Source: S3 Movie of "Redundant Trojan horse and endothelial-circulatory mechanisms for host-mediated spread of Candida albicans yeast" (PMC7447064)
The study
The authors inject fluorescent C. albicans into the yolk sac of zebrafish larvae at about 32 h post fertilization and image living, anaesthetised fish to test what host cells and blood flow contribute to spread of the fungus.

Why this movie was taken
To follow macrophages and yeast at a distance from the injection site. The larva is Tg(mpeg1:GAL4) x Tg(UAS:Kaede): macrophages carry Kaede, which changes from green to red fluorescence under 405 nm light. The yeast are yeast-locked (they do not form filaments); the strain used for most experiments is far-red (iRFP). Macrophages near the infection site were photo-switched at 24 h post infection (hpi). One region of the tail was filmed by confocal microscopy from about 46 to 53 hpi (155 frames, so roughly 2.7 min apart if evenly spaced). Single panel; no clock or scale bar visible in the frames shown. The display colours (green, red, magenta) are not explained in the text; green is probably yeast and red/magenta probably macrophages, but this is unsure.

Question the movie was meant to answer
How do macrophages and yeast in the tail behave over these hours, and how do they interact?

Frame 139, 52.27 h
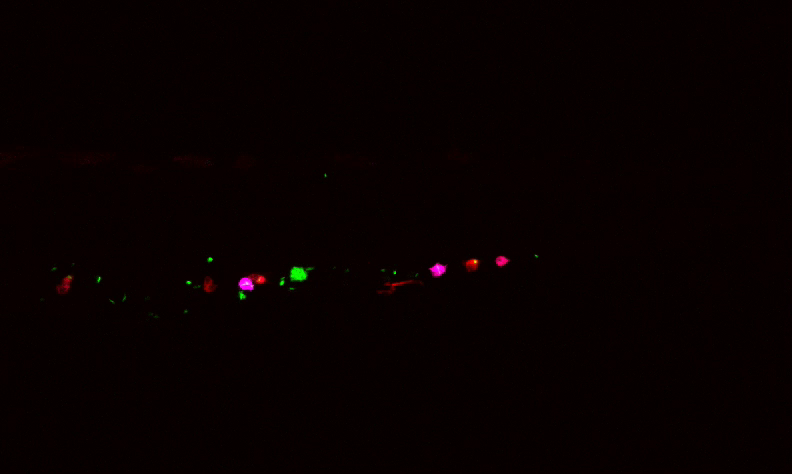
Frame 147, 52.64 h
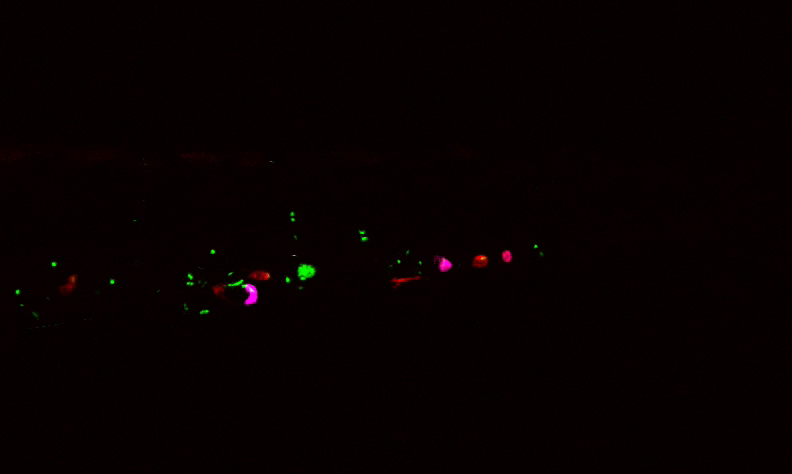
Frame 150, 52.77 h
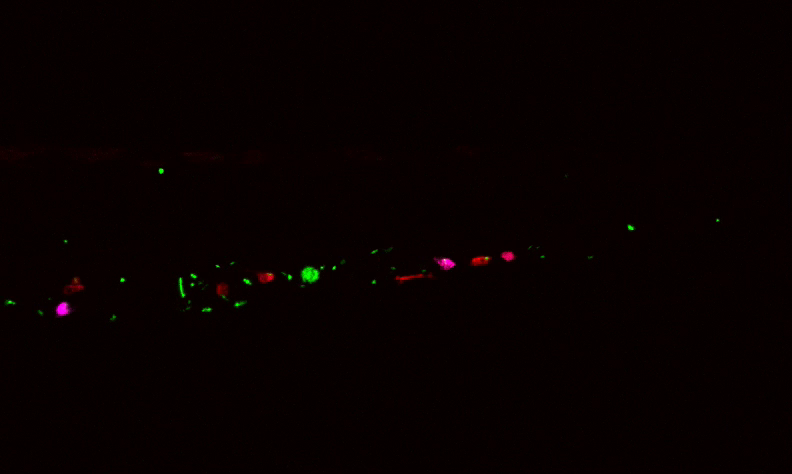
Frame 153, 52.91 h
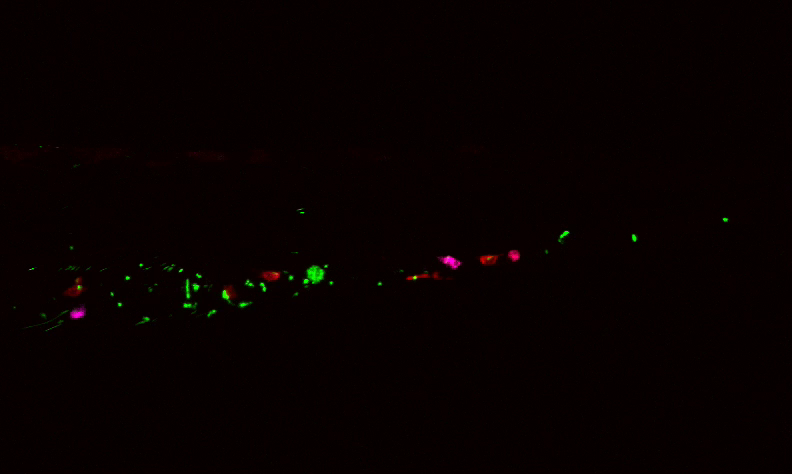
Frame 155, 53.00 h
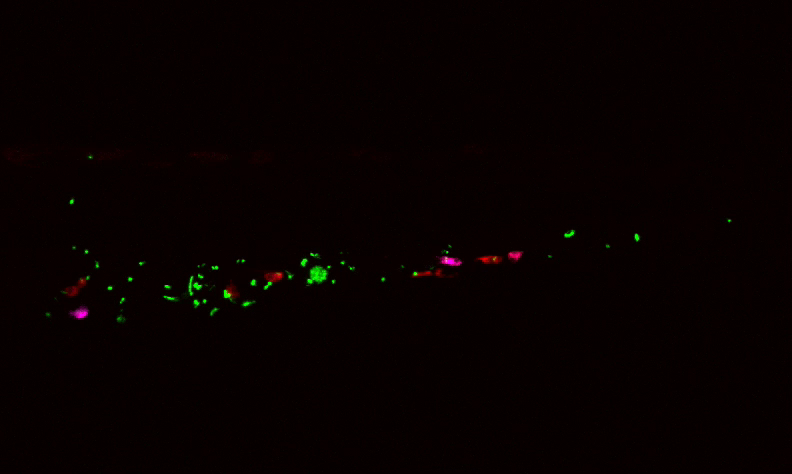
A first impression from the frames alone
Yeast-laden macrophage turns into a crescent with a long yeast body at its tip just before it detaches, possibly live release in the tail. Seen: cargo signal that had overlapped the carrier since 50.55 h shifts to one end as the cell lengthens (52.50-52.59 h). At 52.64 h the cell is a crescent, with yeast in its upper tip and a thin yeast body extending from the tip across the opening. One frame later the cell has gone, and a rod of similar length then lodges nearby. A similarly bright cell lands far away, still overlapped by yeast signal at first and with none clear by 52.77-53.00 h. Known: non-lytic expulsion of C. albicans occurs in cultured macrophages. Inference: a carrier could bring yeast to a distant site, release part of its load alive and leave. Frustrated uptake of a newly arrived chain, or overlap in depth, would look the same.

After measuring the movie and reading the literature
Yeast chain beside departing macrophage, release not shown
In one zebrafish larva's tail, one macrophage bends into a crescent touching a long chain of yeast just before it is swept away, but the chain holds more yeast signal than the cell lost, so it more likely came from outside the cell than from its load.

First, what could not be tested: there are no z-planes, membrane marker, viability marker or faster frames, and this is one event in one cell (1 of 1).

A photo-switched macrophage carrying yeast enters this stretch of tail at about 50.5 h, rolls along it and settles near a yeast clump. The first reader saw it bend into a crescent with a long yeast body at its tip just before it left, and suggested live release.

The picture is real. Solidity falls to 0.70 in frame 147; no other of 41 carrier frames is below 0.87. A green body 21 px long meets the upper tip, and from frame 148 a rod 20-23 px long is lodged about 60 px away. Objects this long are rare, so they are probably one chain (inference).

Release of the cell's own load is not what the signal shows. From frame 146 to 147, yeast signal inside the cell changes from 4554 to 4241, while signal within 18 px outside rises from 694 to 11122; three thresholds agree. The same sum was conserved at frames 142-143, when outside yeast came to overlap the cell (7484 and 7356). A chain from flow, touching, snagging or overlapping the cell, is my best reading (about 60%), ahead of partial release (22%), motion smear (10%) and other causes (8%).

Several results go against me. The chain is never seen arriving. Inside signal had been raised in frames 143-146 and lay at the tip. A comparable spike at frame 138 had no departure, so the jump is not unique. At a strict threshold, signal connected to the cell barely rises, because body and tip separate. In frame 148 the yeast signal near the landed cell lies mostly (20 of 22 px) in a red-only patch, which may be a shifted copy or a second cell; so I cannot say the carrier kept its cargo. No clear yeast is left in it from frame 150, where it is also dimmer, so loss, digestion or focus stay open.

The paper already uses this very cell for non-lytic expulsion: Fig 2C arrows yeast in three panels, and its last panel matches frame 148, with the rod visible but unremarked. Frame 147 is not shown. In the arrowed 5 h 18 event, cargo inside the cell does not drop either. In S4 the one switched cell gains yeast; release there is arrowed in two unswitched cells, which I did not measure. Nearest other work is expulsion and stretching in culture. What is left as new is one frame and a budget that argues against release there.

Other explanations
1. Partial release, including of yeast overlapped or taken up at 142-143: about 22%. FOR: signal polarised to the tip touching the body; raised inside signal just before; rod of matching length next; landed cell has no clear yeast from frame 150. AGAINST: inside signal does not fall enough to pay for the body. Saturation, masking in the cell or out-of-focus yeast could hide some.
2. Failed uptake of an arriving chain: a sub-case of the best explanation, not separable without z-planes. FOR: the 142-143 exchange fits uptake. AGAINST: it equally fits depth overlap.
3. Motion smear in the scan: about 10%. FOR: ghost copies in frame 106 and split colours in 148. AGAINST: the rod persists for at least 6 frames at the same length.
4. Other, including cell death, or body and rod being unrelated: about 8%. AGAINST death: a bright switched cell is seen after the jump. The identity of that cell rests on a jump of about 185 px in one frame, and on the authors' own track.
Loss of green signal in frames 148-150 is a separate fact; release, digestion, focus loss and a second cell in frame 148 are all open.

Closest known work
Nearest: PMC7447064 (source, opened): same cell, and release in the tail already claimed. Left as new: only the crescent/long-body frame and the signal budget, which argues against release there.
PMC3430864 (opened): non-lytic expulsion of hyphal C. albicans by cultured J774.1 macrophages, under 1%, about 40 min; also partial engulfment with stretching then retraction, which resembles failed uptake. Differs: in vitro, hyphae.
PMC6935858 (review, opened): Cryptococcus vomocytosis, including a zebrafish study where more vomocytosis lowered dissemination.
PMC7046190 (opened): virus-enhanced Cryptococcus expulsion; no zebrafish match.
PMC6746390 (abstract only): conidia passed between phagocytes in zebrafish; transfer, not release.

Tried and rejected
Rejected: the carrier's load paying for the body (inside falls about 300, outside rises about 10400). Rejected: channel bleed as the cargo signal (87 resident measurements, median 0 green px, max 9, against median 22 in 41 carrier measurements). Withdrawn from my first draft: that the cell clearly kept its cargo in frame 148, because 20 of 22 green px lie in the red-only patch. Narrowed: a near threefold jump in touching signal is not unique (frame 138 spike) and depends on threshold; the 18-px measure is robust to threshold.

